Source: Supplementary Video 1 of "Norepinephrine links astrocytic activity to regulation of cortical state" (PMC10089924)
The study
The authors use two-photon imaging and electrical recording in the visual cortex of awake, head-fixed adult mice on a running wheel. They study how astrocyte calcium, norepinephrine, arousal and cortical activity relate to each other.

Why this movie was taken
It is the example of imaging norepinephrine and astrocyte calcium together. C57BL/6 mice received two viruses. Neurons express GRAB-NE (green, labelled Neuron-GRABne), a sensor that brightens when extracellular norepinephrine rises. Astrocytes express jRGECO1b (magenta, labelled Astrocyte-jRGECO), which brightens when calcium rises. It is one merged panel in layer 2/3, with no drug or imposed stimulus. The field is about 410 µm wide; scale bar 100 µm. Acquisition was about 1.7 frames per second, averaged 10×, so probably about 6 s per frame; a one-pixel median filter was applied. The caption says 30 min, but 201 frames at that interval would cover about 20 min, so the exact timing is unsure. No clock is printed. The caption does not say whether the green was corrected for blood-related brightness changes.

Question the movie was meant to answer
Do the norepinephrine sensor and astrocyte calcium signals change spontaneously in the awake cortex, where and when, and is there any relation between them?

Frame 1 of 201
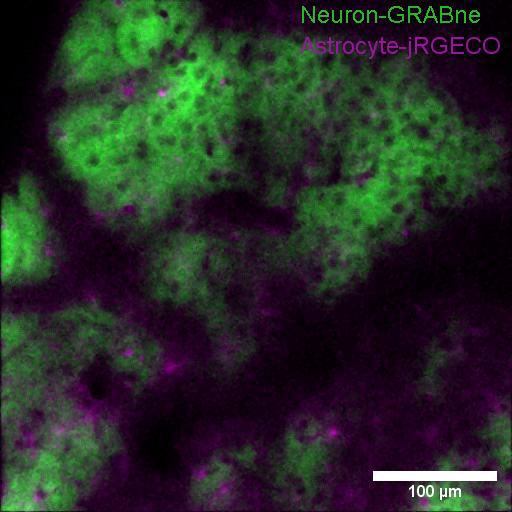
Noradrenergic axons from the locus coeruleus branch through layer 2/3 and release norepinephrine largely into the extracellular space, where it can reach neurons and astrocytes together. Other work shows that release rises with arousal and locomotion, and that astrocytes respond mainly through α1-adrenergic receptors, which act via Gq and IP3 to release calcium from internal stores, typically seconds after the norepinephrine rise. Here neurons carry GRAB-NE on their membranes, so the dense neuropil of dendrites and axons glows around dark, roughly 10 µm holes, most of them probably cell bodies whose interiors lack membrane sensor. The broad dark bands and gaps are probably vessels, their shadows, or tissue with little sensor expression.

No astrocyte is firing strongly at this moment: jRGECO1b forms a faint haze of fine processes across the field, including areas with little GRAB-NE, with scattered small bright spots that may be somata, processes beside vessels, or steady autofluorescence. Neither the haze nor GRAB-NE can be read as high or low from one frame, because patchy brightness mostly reflects expression and optical access; only change over time is informative. With no stimulus given, the recording asks whether norepinephrine and astrocyte calcium fluctuate on their own, and whether one follows the other. At about 6 s per frame, short lags may be unresolved.

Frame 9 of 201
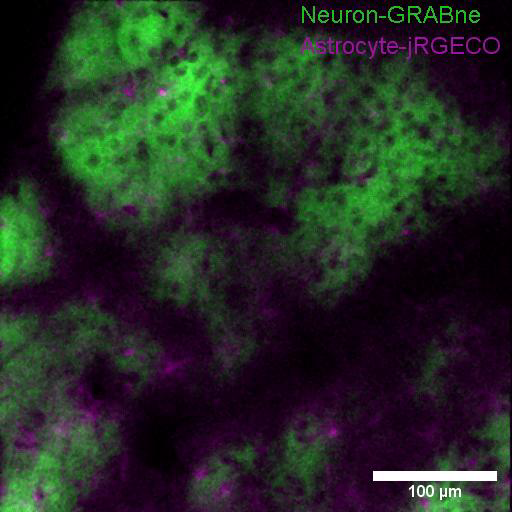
Astrocytes and the norepinephrine sensor settle together to a lower level over this interval, roughly 50 s if each frame is about 6 s. The jRGECO1b haze of fine processes dims by about 7% across the field within the first five or six frames and then stays level, while neuronal GRAB-NE falls by about 5%. The mouse could be calming after an aroused moment that preceded the recording, so that norepinephrine and astrocyte calcium decline together. Early bleaching, a slight focal shift or changing blood absorption could produce the same joint fall, so this is only a guess.

No astrocyte fires: jRGECO1b does not fill a soma or recruit neighbouring cells. The few bright spots, including the pair along the dark band through the upper neuropil, hold their place and brightness, which fits resting fluorescence in somata or autofluorescence better than calcium transients. The level reached by the end gives a reference for later changes, but a joint decline cannot by itself show that one signal depends on the other.

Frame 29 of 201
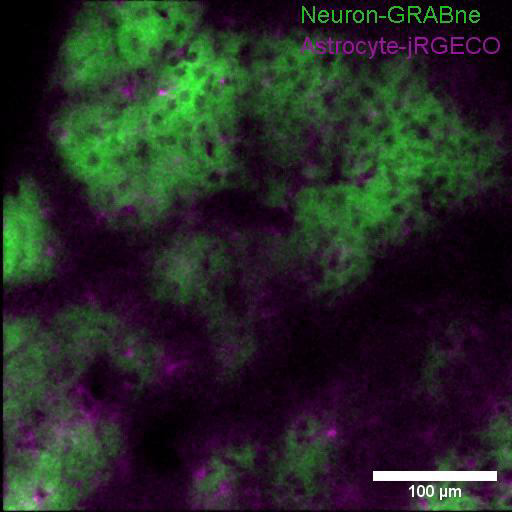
Astrocytes raise calcium weakly but almost everywhere at once, then return to rest. Within about 12 s (frames 11 to 12) the jRGECO1b haze brightens by roughly 10% in nearly the whole field, including tissue with little GRAB-NE, and a few small processes in the upper and right-hand neuropil stand out. By about frame 16 it has faded. No soma fires strongly, so calcium probably rises mainly in the fine processes of many cells, as expected from a shared signal such as arousal-linked norepinephrine acting through α1 receptors and IP3. A second, weaker plateau of about 4% follows around frames 23 to 28.

Neuronal GRAB-NE does not rise first. It dips at frame 10, by about 4% in the open neuropil and 11% beside the dark shadows, and then recovers. A loss concentrated along shadows while jRGECO1b starts to climb fits widening vessels absorbing light, or brain movement, better than falling norepinephrine, and it could hide a small release. Fluorescence of inert GFP also changes at running onset through blood absorption [PMC12119086]. The steady spots beside the upper dark band still look like resting fluorescence.

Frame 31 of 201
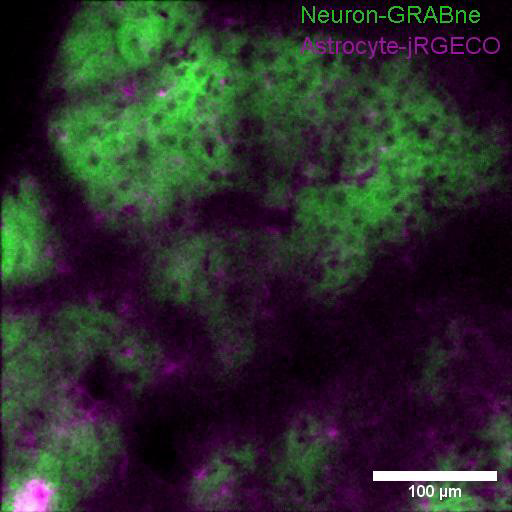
Astrocytes across the field now raise calcium together, and one at the field edge fires strongly within that response. The jRGECO1b haze climbs by roughly 10 to 15% in most of the field by frame 31, and small processes and spots light at many distant sites. The edge cell's dim spot, probably its soma, fills within one frame and then covers a patch about 30 to 35 µm across, cut off by the field edge, as expected when store release floods the soma and nearby processes of a single cell. Near-simultaneous rise without a lit path between sites favours a shared trigger over cell-to-cell spread.

Neuronal GRAB-NE dips at frame 29, mainly beside vessel shadows, as a blank margin shows the image alignment correcting brain movement. It then recovers and slightly exceeds its earlier level by frame 31. The mouse may have moved or become aroused, which in other work raises norepinephrine and astrocyte calcium together. The GRAB-NE gain is small, however, and changing blood absorption could cause it, so release is plausible but not shown. This edge spot, at least, belongs to a living, responsive cell rather than autofluorescence.

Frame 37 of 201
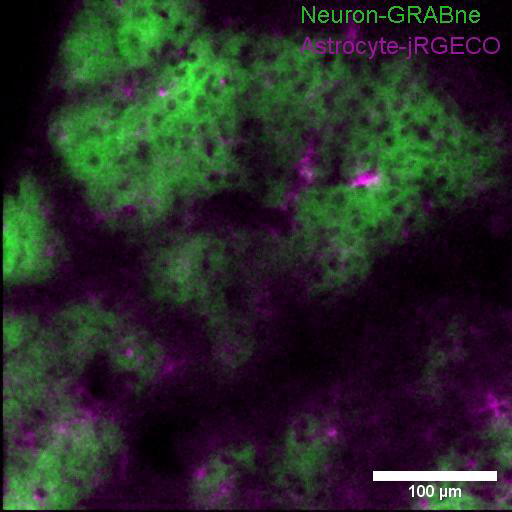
Individual astrocytes and perivascular compartments now fire in turn on top of the field-wide calcium rise, which peaked at frame 31 and is slowly declining. The edge astrocyte recovers within about three frames. Somata, thin branching processes and a star-shaped cell at the opposite edge peak around frames 33 to 35, so strong, local events follow the diffuse rise in fine processes by roughly 10 to 40 s. In other work, locomotion raises calcium in distal astrocyte processes first and in the soma later [PMC10278990]. These sites are scattered and their order follows no advancing front, so separate cells reaching threshold after a shared signal fit better than one wave through gap junctions.

Beside the dark, vessel-like gaps, an elongated structure, probably an endfoot, brightens sharply at frame 35 and stays high. Nearby, calcium rises along a strand, starting next to the larger gap and moving away from it over roughly 20 s, perhaps through perivascular processes.

Neuronal GRAB-NE stays a few percent above its level before the burst, with a brief high at frame 35. That direction fits norepinephrine release, but the image is also sharpest there, so optical change or blood absorption cannot be excluded.

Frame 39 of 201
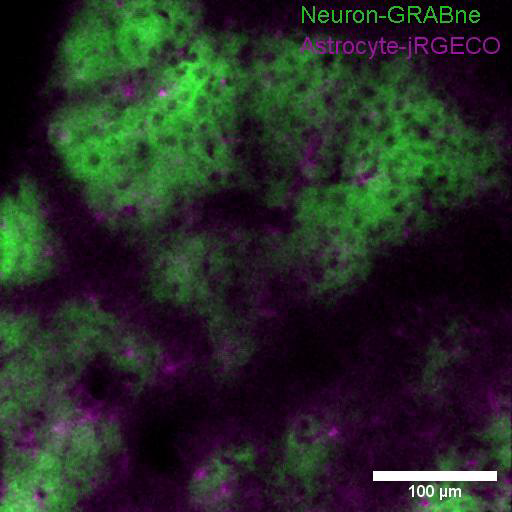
Astrocytes are now clearing the calcium they released, and the coordinated burst is ending. The probable endfoot loses most of its jRGECO1b signal over roughly 12 s, leaving a thin, faint outline. The strand beside the larger gap dims along its length, its upper part lasting longest, and the star-shaped cell at the field edge fades nearly to background. The diffuse haze also falls toward its level before the burst. Resting spots along the upper dark band stay bright, so the small tissue shift does not easily explain these losses. SERCA pumps refilling the stores, together with export across the plasma membrane, probably drive the recovery.

No new soma fires strongly. A small cell with short processes near the lower-left gaps stays visible, with no clear spread to neighbours. Neuronal GRAB-NE shows no sharp change as calcium falls and remains near its level before the burst. A modest norepinephrine pulse therefore neither stands out nor can be excluded; the calcium response was clearly shared across the field, but its trigger remains open.

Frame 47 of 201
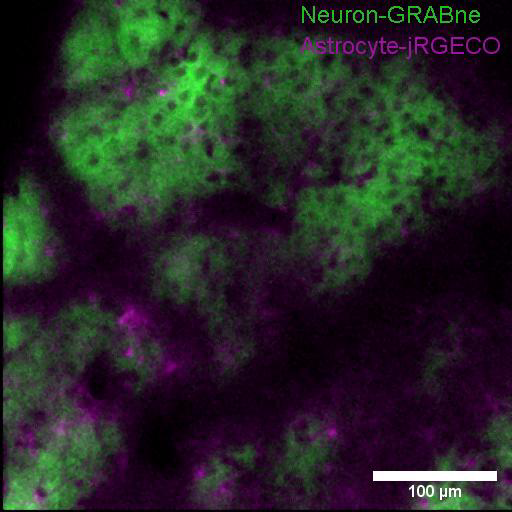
Astrocytes first return to quiet, then raise calcium across the field again. Over most of this interval, about 40 s, the jRGECO1b haze stays at its lowest level: the strand beside the larger upper gap and the endfoot remnant fade into background, completing the recovery. Only a small process near the lower-left gaps brightens briefly around frames 42 and 43. Then, at frame 47, one astrocyte above the lower-left gaps rises within about one frame to a bright patch nearly 30 µm across. A weaker, branched patch appears in the upper neuropil about 150 µm away, and the diffuse haze climbs by several percent in most of the field. Store release thus fills one cell while many fine processes respond more weakly, which fits a shared trigger acting on cells of unequal excitability.

At the same frame the tissue shifts by a few micrometres and neuronal GRAB-NE dips, by about 5% in open neuropil and 10% beside shadows, as expected from brain movement or widening vessels absorbing light. The mouse probably moved. The dip runs opposite to norepinephrine release and could conceal it, so the sensor neither supports nor excludes release here.

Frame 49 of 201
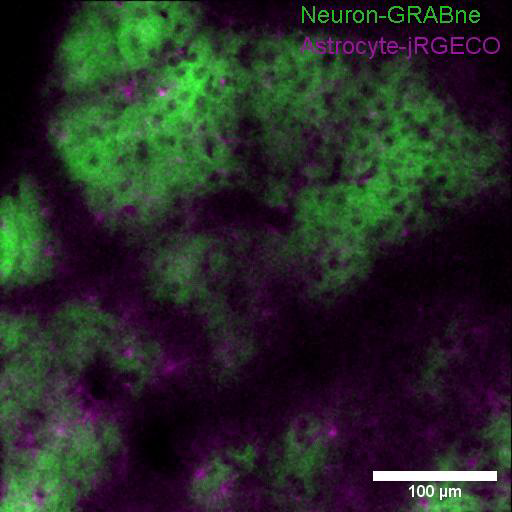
The astrocyte above the lower-left gaps shuts its calcium event down almost as fast as it started it, while the weaker field-wide rise around it peaks and starts to fade. Its jRGECO1b patch drops to a faint haze within one frame and is nearly at background by the next, so the strong event lasts roughly 12 to 20 s. The branched patch in the upper neuropil also fades. The diffuse haze is highest at frame 48, about 10% above its resting level, and still raised at frame 49. Calcium pumps probably cleared a short pulse of store release, and no adjoining soma fires strongly, so the broad, weak rise probably reflects many processes sharing an input rather than spread from this cell.

The tissue moves back a few micrometres at the same time, but small resting spots just below the cell stay visible, so a focus change alone is unlikely to explain the loss. Neuronal GRAB-NE recovers from its dip to about its earlier level without clearly exceeding it. The response thus looks like a brief, mild arousal-like event in astrocytes, with norepinephrine release unproven.

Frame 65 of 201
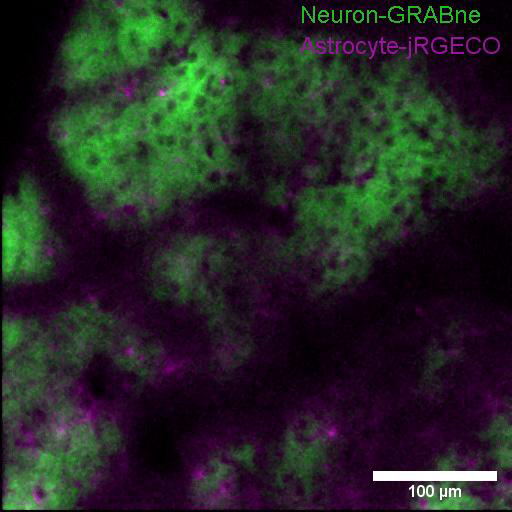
Astrocytes produce another weak field-wide calcium rise, and separate cells fire during and after it. The previous rise fades by frame 51. Near the lower-left corner, a rim-shaped astrocyte compartment then brightens from about frame 53, is strongest at 57 to 58 and fades by about frame 60. As it does so, the jRGECO1b haze climbs by roughly 5 to 8% over most of the field and falls again by frame 63. The astrocyte near the lower edge fires next: its spot brightens from frame 59, peaks at 62 and is back near rest by 65, an event of about 30 s. It stays compact, around the soma and nearest processes. No lit path joins the two cells, so each probably released its own stores under a shared influence.

Blank margins around frames 53, 56 and 57 suggest that the brain moved as the broad rise developed. Neuronal GRAB-NE stays roughly level during it. At frame 65 GRAB-NE drops by about 5% in open neuropil and 15% beside vessel shadows, again with a small movement. That pattern fits dilating vessels or displacement rather than a fall in norepinephrine.

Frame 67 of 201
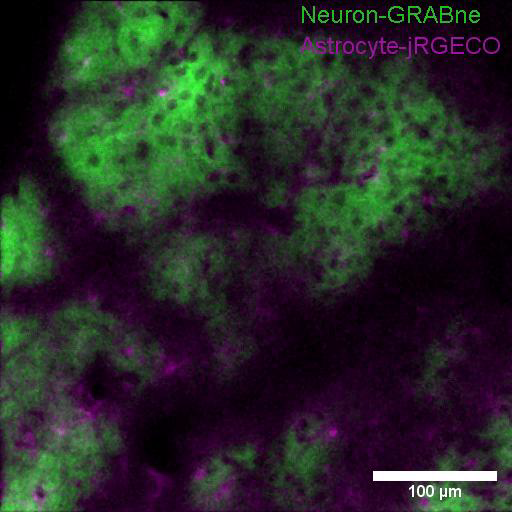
Astrocytes raise calcium across the field again, with a few small compartments standing out above the general rise. The jRGECO1b haze increases by about 6% in most areas at frame 66, one frame after the movement and GRAB-NE dip at frame 65. A thin, curved, forked structure at the lower margin of the large lower gap appears within about 6 s. Its position and shape suggest an endfoot or perivascular process, where local store release or calcium entry could add to a shared signal. A pale spot in the uppermost neuropil has also brightened, and small processes near the strip beside the dark slit in the right-hand neuropil are more visible by frame 67.

The sites lie far apart with no lit path between them, and the simultaneous diffuse rise favours a weak shared input, perhaps arousal, over separate local triggers. Neuronal GRAB-NE climbs back from its dip to about its earlier level and no further. Because blood absorption or movement probably produced the dip, the recovery cannot be counted as norepinephrine release, though release could be hidden within it.

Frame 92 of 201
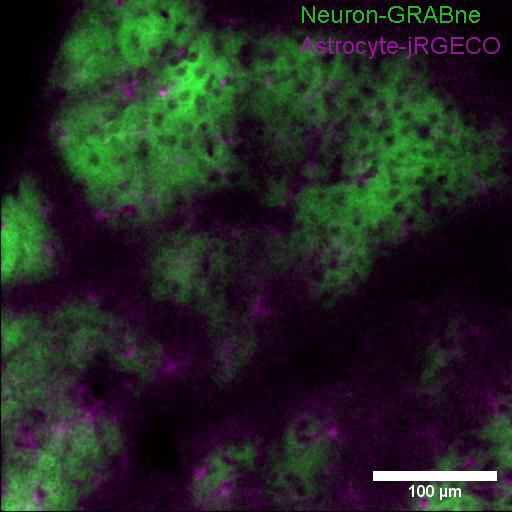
The field-wide rise subsides, and the astrocyte in the lower-left corner then fires again within roughly the territory that lit around frame 31. The forked perivascular process and the pale spot in the uppermost neuropil lose jRGECO1b signal within about 25 s. A weak broad rise around frames 71 to 72 follows another movement and dip in GRAB-NE. The corner astrocyte brightens from a small spot at frame 74, fills a patch about 30 µm across by frames 77 to 78, and by frame 79 keeps a small bright core within a paler haze that is gone soon after. Calcium probably spread from one part of the cell through its processes and was then cleared, yet no neighbouring soma joined, which fits store release confined to one cell's territory.

Astrocytes are then at rest from about frame 82, apart from a small branched structure, probably another astrocyte or perivascular process, that brightens in the dark central region around frames 90 to 92. Neuronal GRAB-NE drifts slowly down by about 6% from frame 81, which could be falling norepinephrine, bleaching or focal drift.

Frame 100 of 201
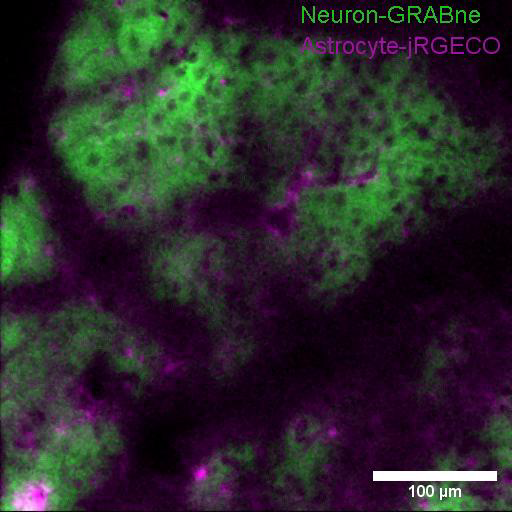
Astrocytes now raise calcium together across nearly the whole field, in a strong, coordinated burst. After roughly 90 s near rest, the jRGECO1b haze climbs by about 6% at frame 98 and 20% by frame 100, in almost every part of the tissue, including areas with little GRAB-NE. Within this rise, the tip of the large vessel-like gap, the strand leaving it and the strip beside the nearby slit brighten at frame 99, and the lower-left corner astrocyte fires again, filling about 30 µm by frame 100. The lower-edge soma that fired around frame 62 joins.

The continuous outline probably marks endfeet sheathing a branching vessel. Sites roughly 300 µm apart join within about 12 s with no lit path between them, which favours a shared trigger over cell-to-cell spread. Neuronal GRAB-NE dips at frame 97, mostly beside vessel shadows, with a small brain movement, then climbs about 9% from that dip to stand a few percent above its previous level by frame 100. The sequence fits movement and arousal releasing norepinephrine, but vessels changing size would also alter GRAB-NE, so that trigger remains likely rather than shown.

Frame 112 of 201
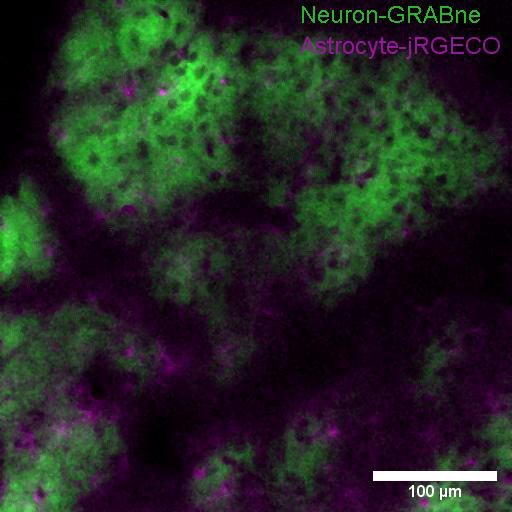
Astrocytes finish their coordinated burst in stages, while the norepinephrine sensor stays raised for longer. The diffuse haze peaked at frame 100; the lower-edge soma, the strip beside the slit, a perivascular patch near the left edge and a patch in the upper neuropil peak at frames 101 to 102, as the corner astrocyte fades. Strong soma and endfoot events therefore again trail the rise in fine processes. Along the strand, jRGECO1b becomes strongest farther from the vessel-like gap over roughly 12 s, perhaps through connected endfeet or successive local release. By about frame 105 most calcium has been pumped away and only resting spots and faint outlines remain.

Neuronal GRAB-NE peaks at frames 103 to 104, about 7% above its level before the burst on average, roughly 4% in neuropil far from shadows, and declines to that level by about frame 110. This is a field-wide, transient rise in the direction of norepinephrine release. It is largest beside shadows, however, and sensor-bearing neuropil becomes visible at the gap's upper edge, so a narrowing vessel letting more light through probably contributes. The later GRAB-NE peak need not mean that release followed calcium, because the initial dip could mask its onset.

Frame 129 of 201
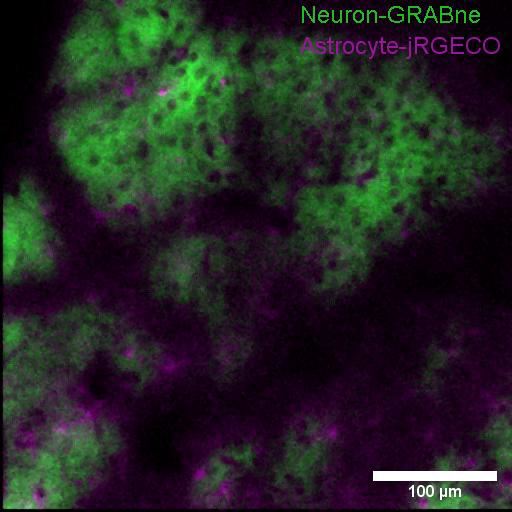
Astrocytes stay mostly at rest after the burst but give one brief local event and one weak field-wide rise. Around frames 113 to 114 a small branched process near the lower-left gaps brightens for about 12 s, at the site that flickered around frame 43, probably local store release. Then the jRGECO1b haze rises by about 5% over most of the field at frames 121 to 123 and fades by 126, without a strong soma firing. The rest of the time the spots along the upper dark band, the lower-edge soma and the perivascular outlines keep their brightness. Astrocytes are therefore not silent; they have answered weakly, perhaps because the trigger was small or stores and IP3 receptors were still recovering.

Blank margins at frame 120 show alignment correcting a brain movement just before that rise, and neuronal GRAB-NE dips at the same frame by about 3% in open neuropil and 9% beside shadows before returning to its level. The mouse may have moved and become briefly aroused, but no GRAB-NE gain follows. At frame 129 a second margin and GRAB-NE dip appear, again likelier from movement or vessels than from norepinephrine.

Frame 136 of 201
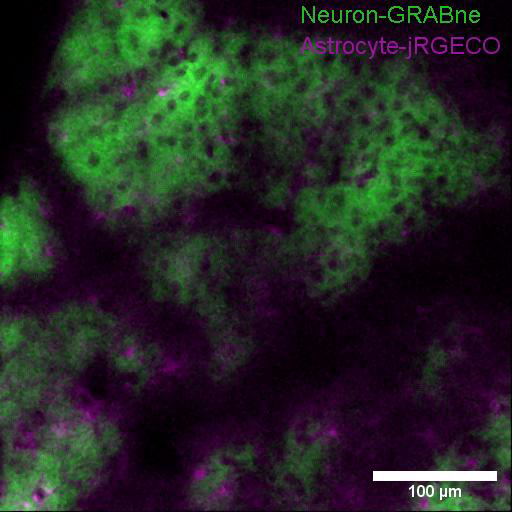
Astrocytes raise calcium weakly across the field soon after the movement at frame 129. The jRGECO1b haze grows by about 5 to 7% over most of the tissue between frames 130 and 134 and begins to fade by 136. It is a little stronger near the strip beside the slit around frame 134 and in the lower-left corner at frames 134 to 135, yet no soma fires brightly and no endfoot lights as in the coordinated burst. Many fine processes probably release a little calcium under a shared, mild input that stays below what most somata need. The spots along the upper dark band keep their brightness.

Neuronal GRAB-NE stays about 3 to 4% below its earlier level until about frame 133 and then recovers, most slowly beside shadows. Increased blood absorption or a small displacement after movement would explain a loss while astrocyte calcium rises; falling norepinephrine would not readily do so. Release at the same time is possible but hidden. Two weak rises following two apparent movements suggest that astrocytes still respond to the animal's state, although no running record is shown.

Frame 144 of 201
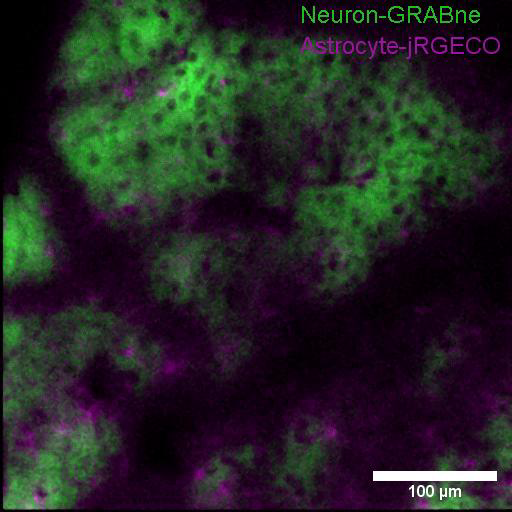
Astrocytes settle back to rest, then begin another slight rise as the brain moves. From frame 137 to 143, about 40 s, the jRGECO1b haze falls to its lowest level, and the spots along the upper dark band, the lower-edge soma and the outlines around the vessel-like gaps keep their resting brightness. Pumps have probably cleared the small calcium load of the preceding rise. No strong single-cell event has occurred since the coordinated burst ended, nearly four minutes if frames are about 6 s apart, although weak field-wide rises have.

At frame 144 blank margins return at two field edges. In the same frame the jRGECO1b haze is already about 3% brighter, while neuronal GRAB-NE is 2 to 3% dimmer in open neuropil and about 5% dimmer beside shadows. A few micrometres of displacement or wider vessels probably cause that dimming, so it cannot be read as falling norepinephrine. The opposite change in jRGECO1b suggests that astrocytes are starting to respond to the movement or arousal, but one frame cannot establish it.

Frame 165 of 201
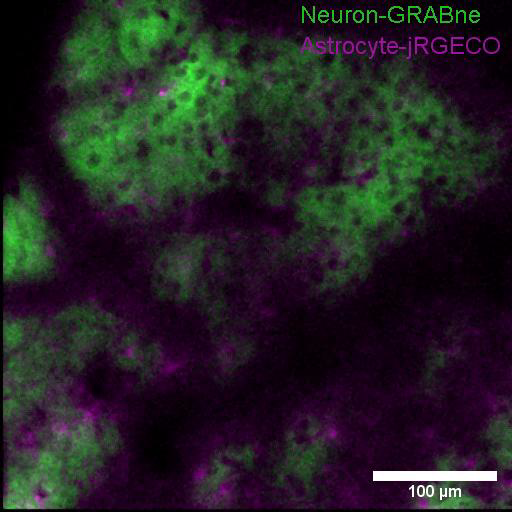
Astrocytes follow the movement at frame 144 with two weak, broad calcium rises and then enter their longest rest. The jRGECO1b haze stands about 5% above rest through frames 145 to 149 and peaks again at 151 to 152 beside another brain movement. By frame 155 it is back at rest, and it stays there for almost a minute. No soma or endfoot fires strongly, so the pause in bright events now lasts about six minutes, though fine processes have responded several times within it. That makes an unresponsive network or empty stores unlikely; a trigger too weak to drive somata fits better, but no behavioural record is shown.

Neuronal GRAB-NE stays level, then slides gradually from about frame 158 and drops sharply at frame 165, by about 6% in open neuropil and 16% beside vessel shadows, as the image again shows a movement. The jRGECO1b haze is brightening in that same frame. The drop therefore probably reflects displaced tissue or blood absorbing more light; the slow slide could be falling norepinephrine, focal drift or bleaching.

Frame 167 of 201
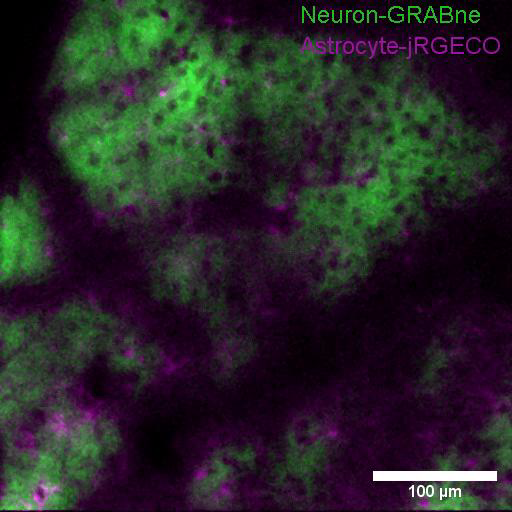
Astrocytes answer the movement at frame 165 with a field-wide calcium rise, ending the long pause in bright events. By frame 167 the jRGECO1b haze is more than 10% above rest in nearly all of the tissue. On top of it, a compartment near the lower-left corner brightens around a dark, cell-sized hole and forms a stronger pale rim, perhaps calcium in astrocyte processes wrapping a neuronal soma or small vessel. A patch above it, in the same neuropil, also brightens and stays raised. Processes near the strip beside the slit light briefly at frame 166, then fade as small spots near the tip of the large vessel-like gap become more visible.

Several of these sites joined the coordinated burst around frame 99, and the near-simultaneous diffuse rise favours a shared trigger. The tissue shifts a few micrometres, but a focal change would not easily brighten almost the whole field. Neuronal GRAB-NE recovers from its sharp drop to about its earlier level. Movement-linked arousal and norepinephrine release are plausible, but a recovery from probable blood absorption or displacement does not demonstrate release.

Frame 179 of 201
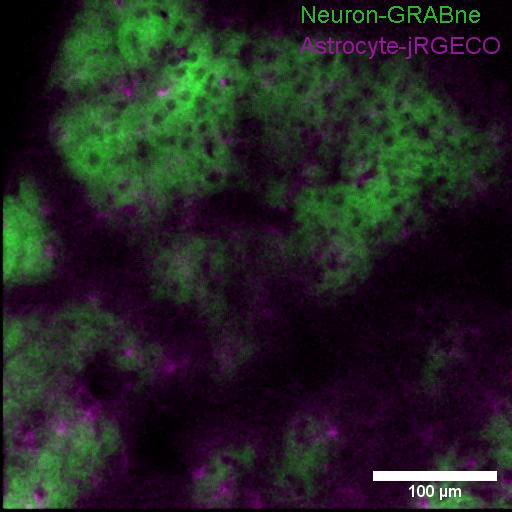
Single astrocytes and perivascular compartments fire in turn after the field-wide rise, then all return to rest. The lower-left rim grows into a bright jRGECO1b patch roughly 30 µm across by frames 169 to 170, its centre now filled. By 171 it is fading and by 173 little more than the resting spot remains. The earlier wrapped neuron or vessel is therefore more likely the astrocyte's own soma, with calcium rising in nearby processes before store release reached the cell body. Spread from processes to soma is known from locomotion responses [PMC10278990].

The strip beside the slit, more than 300 µm away, peaks at frame 171. The strand leaving the vessel-like gap lights low down at 168 and farther out at 172 to 173, the same order as in the two earlier bursts. A forked structure bordering the dark centre flashes at 173, and the lower-edge soma peaks at 173 to 174 and recovers soon after. No lit path links these sites, so a shared trigger reaching cells of different readiness fits better than one travelling wave. Repeated firing of the strip, strand and lower-edge soma suggests that some compartments respond more readily.

Neuronal GRAB-NE stays slightly above its level just before the movement, then dips with another shift at frames 178 to 179. A large norepinephrine surge remains undetected.

